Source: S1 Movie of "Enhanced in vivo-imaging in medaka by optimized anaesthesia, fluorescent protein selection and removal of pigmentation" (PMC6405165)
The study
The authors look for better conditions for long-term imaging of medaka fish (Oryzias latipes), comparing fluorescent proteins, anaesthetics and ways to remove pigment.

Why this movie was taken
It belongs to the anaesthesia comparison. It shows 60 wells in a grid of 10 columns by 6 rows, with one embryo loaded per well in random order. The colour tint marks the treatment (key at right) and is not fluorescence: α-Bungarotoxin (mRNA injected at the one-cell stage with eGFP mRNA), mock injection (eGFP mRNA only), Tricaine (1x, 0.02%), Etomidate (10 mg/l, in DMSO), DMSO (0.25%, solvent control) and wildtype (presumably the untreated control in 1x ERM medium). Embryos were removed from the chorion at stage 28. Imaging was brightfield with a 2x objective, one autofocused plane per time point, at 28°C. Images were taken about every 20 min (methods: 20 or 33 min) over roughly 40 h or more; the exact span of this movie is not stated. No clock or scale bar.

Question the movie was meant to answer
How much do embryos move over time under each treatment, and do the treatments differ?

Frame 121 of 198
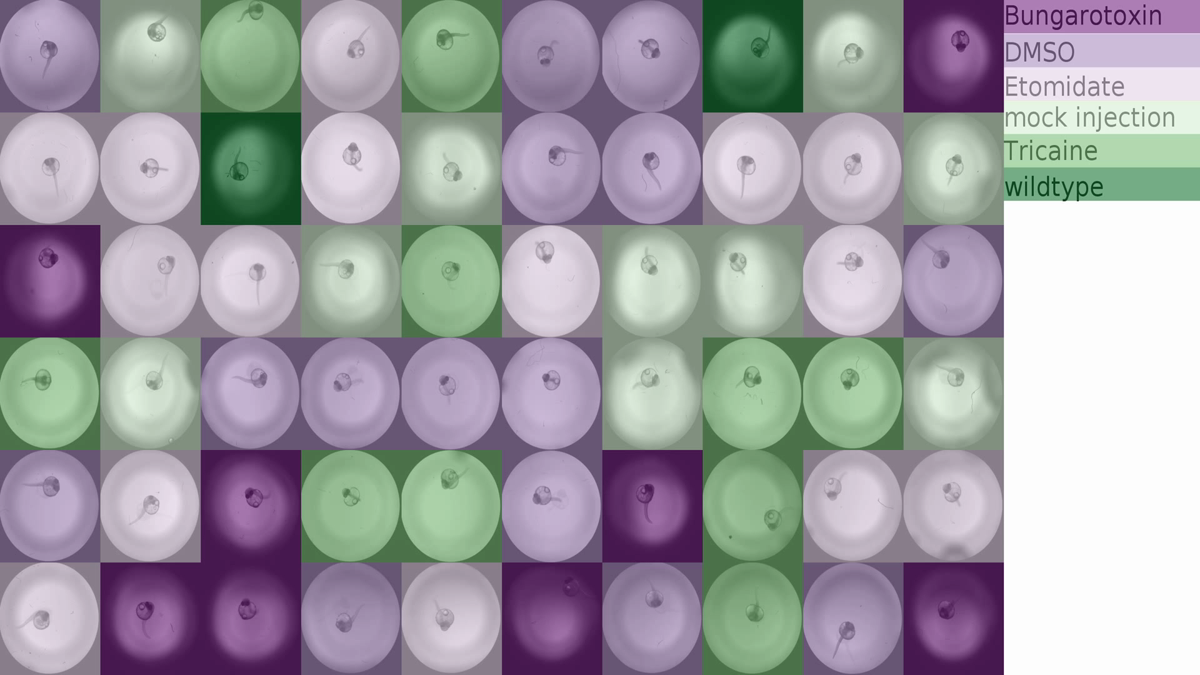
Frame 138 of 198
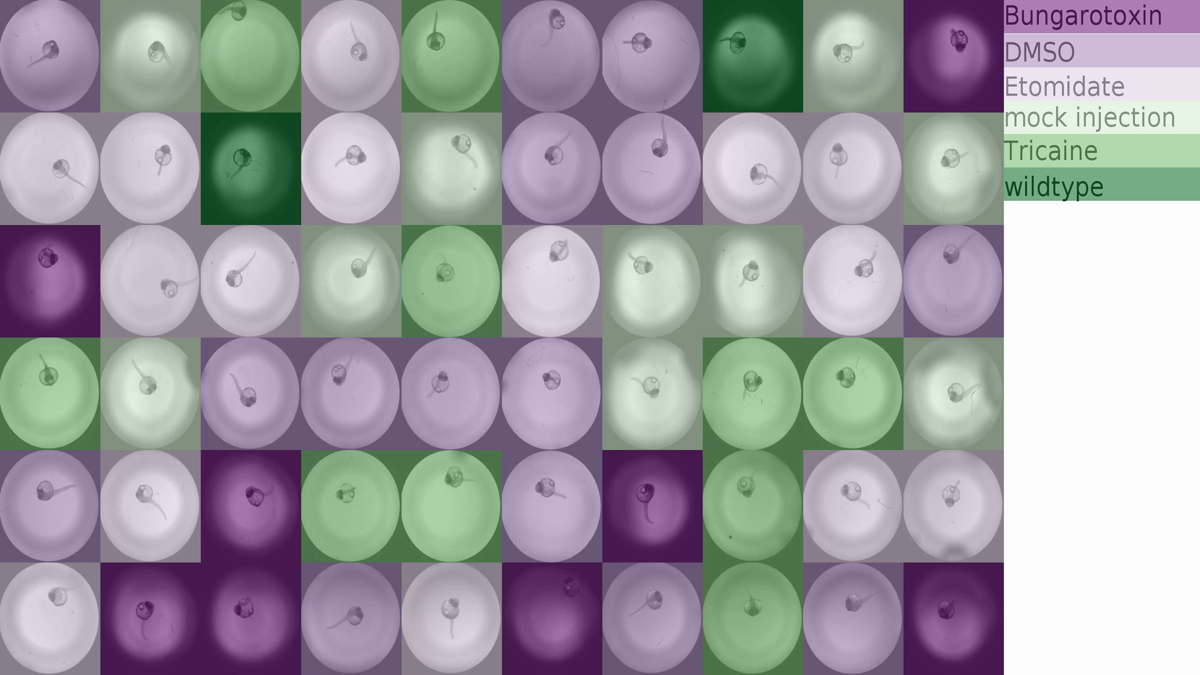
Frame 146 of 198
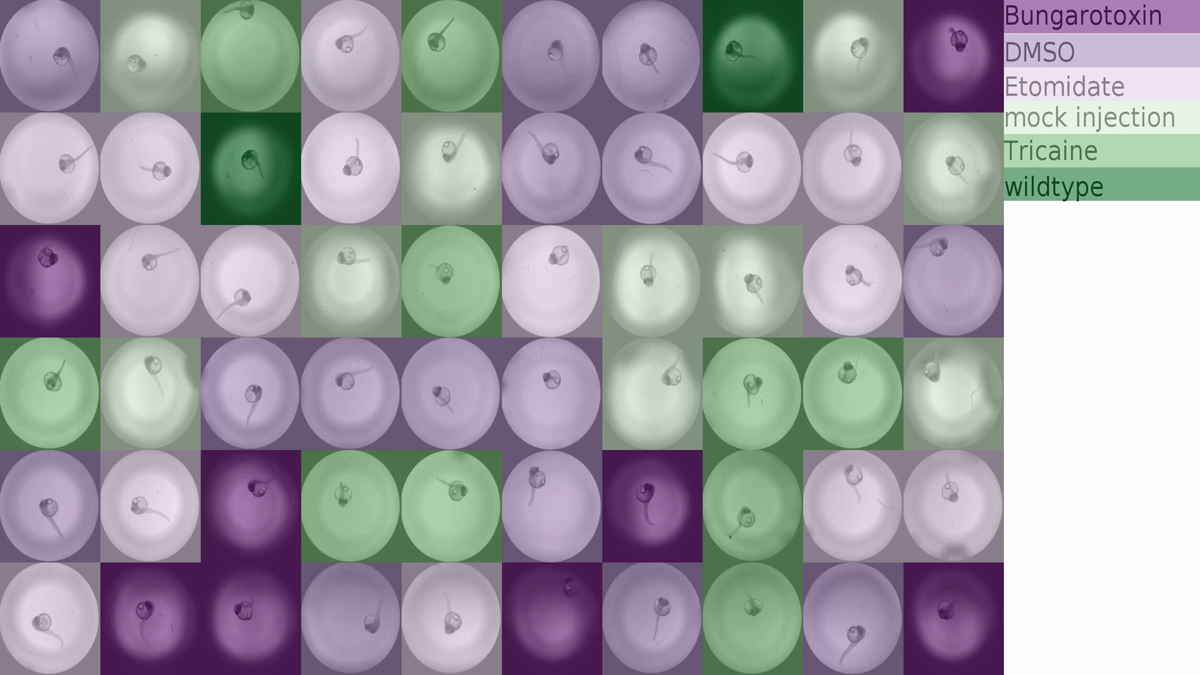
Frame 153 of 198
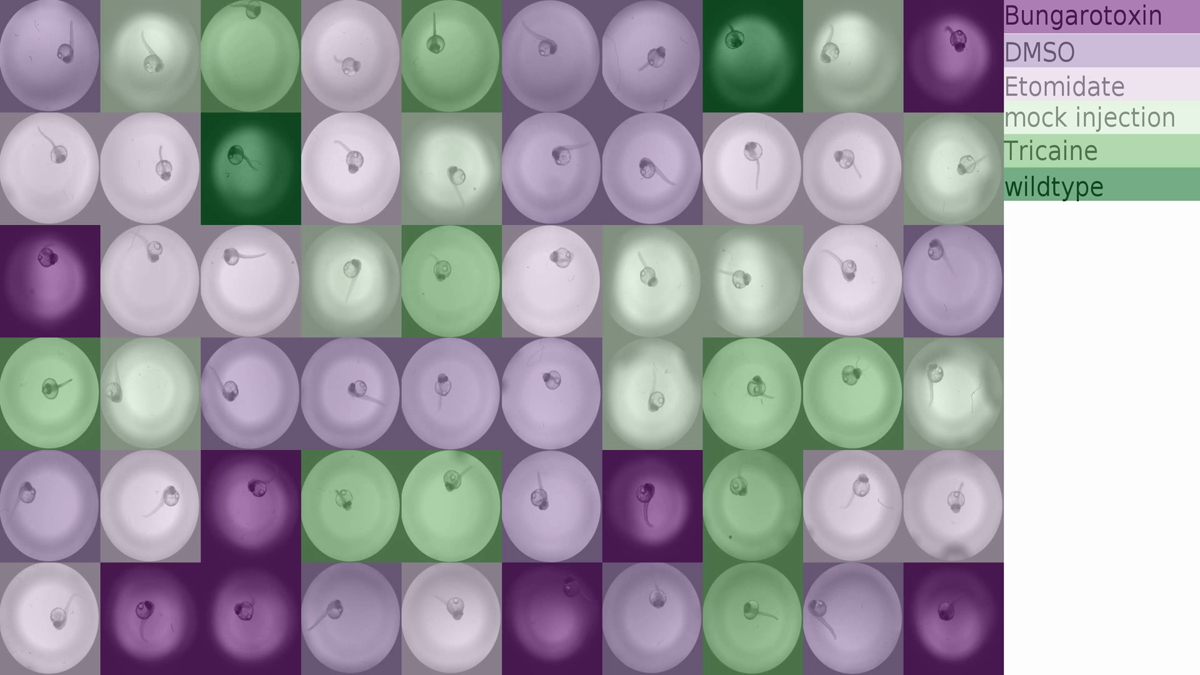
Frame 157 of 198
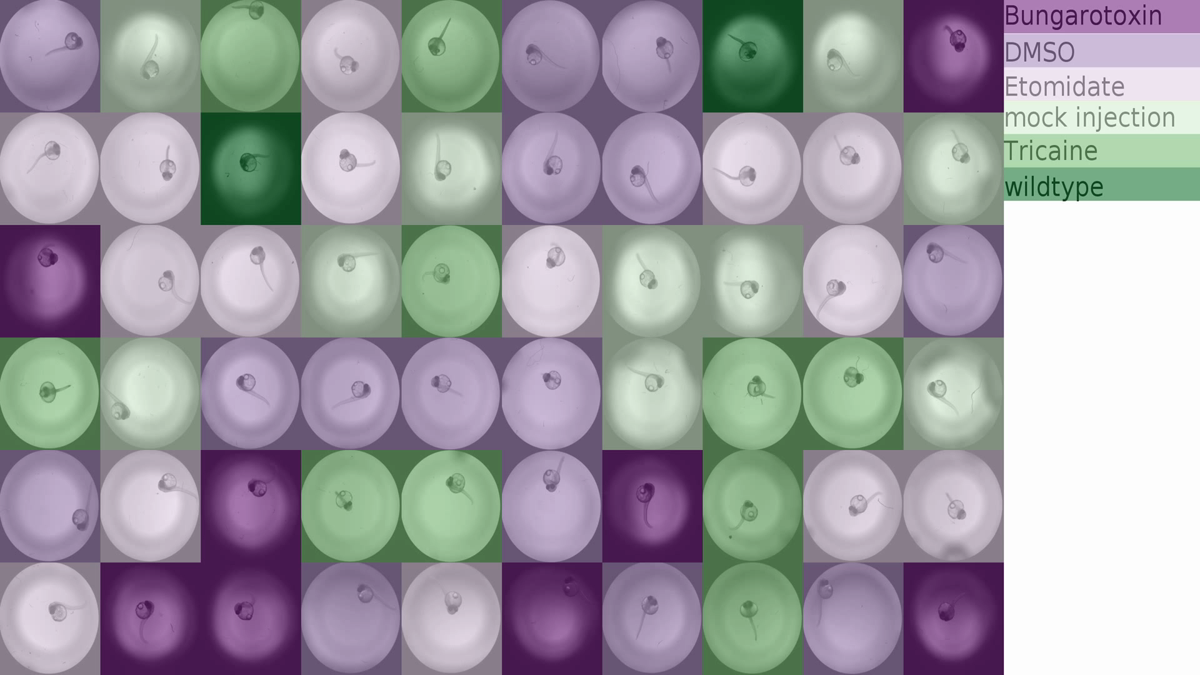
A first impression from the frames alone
One tricaine embryo pivots clockwise through about a full circle with hardly any reversal. Seen: the tail points lower-left at 113, left at 130, up at 138, right at 152, lower-right at 169, down at 181 and left at 195, while the yolk moves little. Other tricaine embryos also keep one sense, some clockwise and some counterclockwise, which argues against tilt or flow. Inference: under incomplete sodium-channel block, weak bends or pectoral fin beats to one side could add up like a ratchet. Embryos lying dorsal-up and belly-up would then turn in opposite senses for the same body side. Heartbeat or cilia would be spared by bungarotoxin, yet bungarotoxin embryos of this age do not turn, unless their curved tails anchor them.

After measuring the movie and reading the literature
Slow one-way turning is not tricaine-specific
An anaesthetised medaka embryo really did swivel clockwise through about a full circle over many hours, but it had turned the other way just before, and similar slow turning appears in one solvent-control embryo, some etomidate embryos and up to three of eight toxin-injected embryos.

The cause of this turning cannot be tested here: there is no video-rate film, no embryo given both agents, and no check of paralysis while embryos turned. What can be tested is whether the turning is there, and where else it occurs.

A medaka embryo under tricaine, sitting in its well with the tail free, swivels clockwise through about a full circle. It can be followed image by image. Registration that recovers synthetic rotations to within 4 degrees gives net -358 degrees over frames 131 to 198, with 33 forward and 10 backward steps. It is less tidy than first described: every sixth frame is a duplicate, frames 113 to 131 are rocking with 7 steps each way, and the yolk wandered by about its own diameter.

The main correction lies just before. From about frame 88 to 112 the same embryo went round the other way, apparently with the same face up; in a 30-step scan this is its strongest run, at p = 0.012. So this embryo has no fixed handedness, which speaks against a ratchet whose sense is set by the side facing up. In frames 131 to 198, 7 of 10 tricaine embryos made a mostly one-way turn of half a circle or more, four clockwise and three counterclockwise. Opposite senses, still neighbours and fixed debris argue against tilt or flow.

Nor is turning confined to tricaine. One DMSO embryo turned over 1000 degrees without reversal, an etomidate embryo nearly as much, and 3 of 8 bungarotoxin embryos pass the same test: 5,3 plainly, 6,3 fairly, 3,1 through blurred images. Five of 8 do not. All eight barely rotate in frames 131 to 198, although four shift pose near the end.

For the late tricaine turn, feeble incompletely blocked movement fits best, since age-matched bungarotoxin embryos are nearly still and the paper finds tricaine block incomplete. The early bungarotoxin turns fit less well: toxin made from injected mRNA should be strongest early, yet movement starts high and dies away. Either early paralysis was incomplete, or another motor is at work. Yolk-sac contraction waves are a candidate I recall from older medaka work but did not retrieve.

The paper plots only an undirected index (Fig 4B). The nearest other paper opened, in zebrafish, reports residual twitching in tricaine and minor rolling or slippage in bungarotoxin. What is left as new is the sustained, switchable one-way turning. I found no report of it, in a search limited to open papers. The value is modest: movement scores in loose embryos may include turning.

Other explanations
1. A motor that does not need acetylcholine receptors: rhythmic contraction waves of the medaka yolk-sac envelope (recalled from older literature, not found in the searches) or surface cilia. About 30% for 4,1; about 45% for the bungarotoxin turns.
FOR: 3 of 8 bungarotoxin embryos turned early and then stopped; toxin from injected mRNA should wane, so early movement that vanishes is the wrong way round for fading paralysis. The published bungarotoxin index starts near the controls and decays. Startle responses in bungarotoxin embryos at stage 31 are near zero (Fig 4C), though not tested during the turning. The DMSO turn slowed smoothly from about 90 to 2 deg per image.
AGAINST: 5 of 8 bungarotoxin embryos show no such turn; no wave is visible; the stop needs a second reason, e.g. the tail coming out and anchoring the body, yet free-tailed 4,1 still turns. Pose shifts after frame 180 in four bungarotoxin embryos may mean paralysis was not complete.

2. Incomplete bungarotoxin block in 5,3, 6,3 and 3,1, with neuromuscular turning throughout. About 45% for those embryos; not excluded.

3. Tilt, convection, stage shaking: about 5%. AGAINST: opposite senses in the same frames, still neighbours, fixed debris.

4. Tracking or sampling artefact: excluded for 4,1 by eye and correlation. Aliasing remains possible for 3,5 and for the fast part of DMSO 4,6.

5. Chance run of unbiased kicks, about 15% for 4,1: p = 0.0018 in the reader's window, but serially correlated kicks would weaken that, and 4,1's own scan p is 0.012.

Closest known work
PMC6405165 (source, opened): same movie; incomplete tricaine block as a scalar index; no direction.
PMC4526548 (opened; the nearest other paper): zebrafish, bungarotoxin mRNA against tricaine; tricaine embryos keep twitching, bungarotoxin embryos show only minor movement, including rolling during cleavage and epiboly and slippage in agarose. Left as new: hours-long one-way turning with a sense that can flip, in loose medaka embryos, including up to 3 of 8 bungarotoxin embryos.
PMC4121177 (opened): tricaine at normal doses blocks nerve rather than muscle in zebrafish larvae; no turning in the passages read.
PMC10336567 (title and opening only): medaka immobilised with bungarotoxin mRNA; not read.
Rhythmic contraction waves in medaka eggs: recalled, not retrieved; a lead only.

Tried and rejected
Tail-tip segmentation over all wells: works for 4,1 but jumps to debris at frame 181 and fails on coiled embryos; replaced by polar registration. Checks failed with errors. Turn sense against head-to-tail direction: by eye on stills, 4,8 and 5,5 seem to turn head-first, 3,5 and 5,8 tail-first; no rule, not measured. Comparing treatments by fraction turning: rejected, most control and solvent embryos move too fast to register. Bungarotoxin 1,10 (+404 deg) rejected, p = 0.76. Mock 4,7 and etomidate 2,8, 3,3 pass the scan but on only 8-16% of windows, and the yolk of 4,7 and 3,3 moved 15.5 and 28.9 px, so they are not relied on.

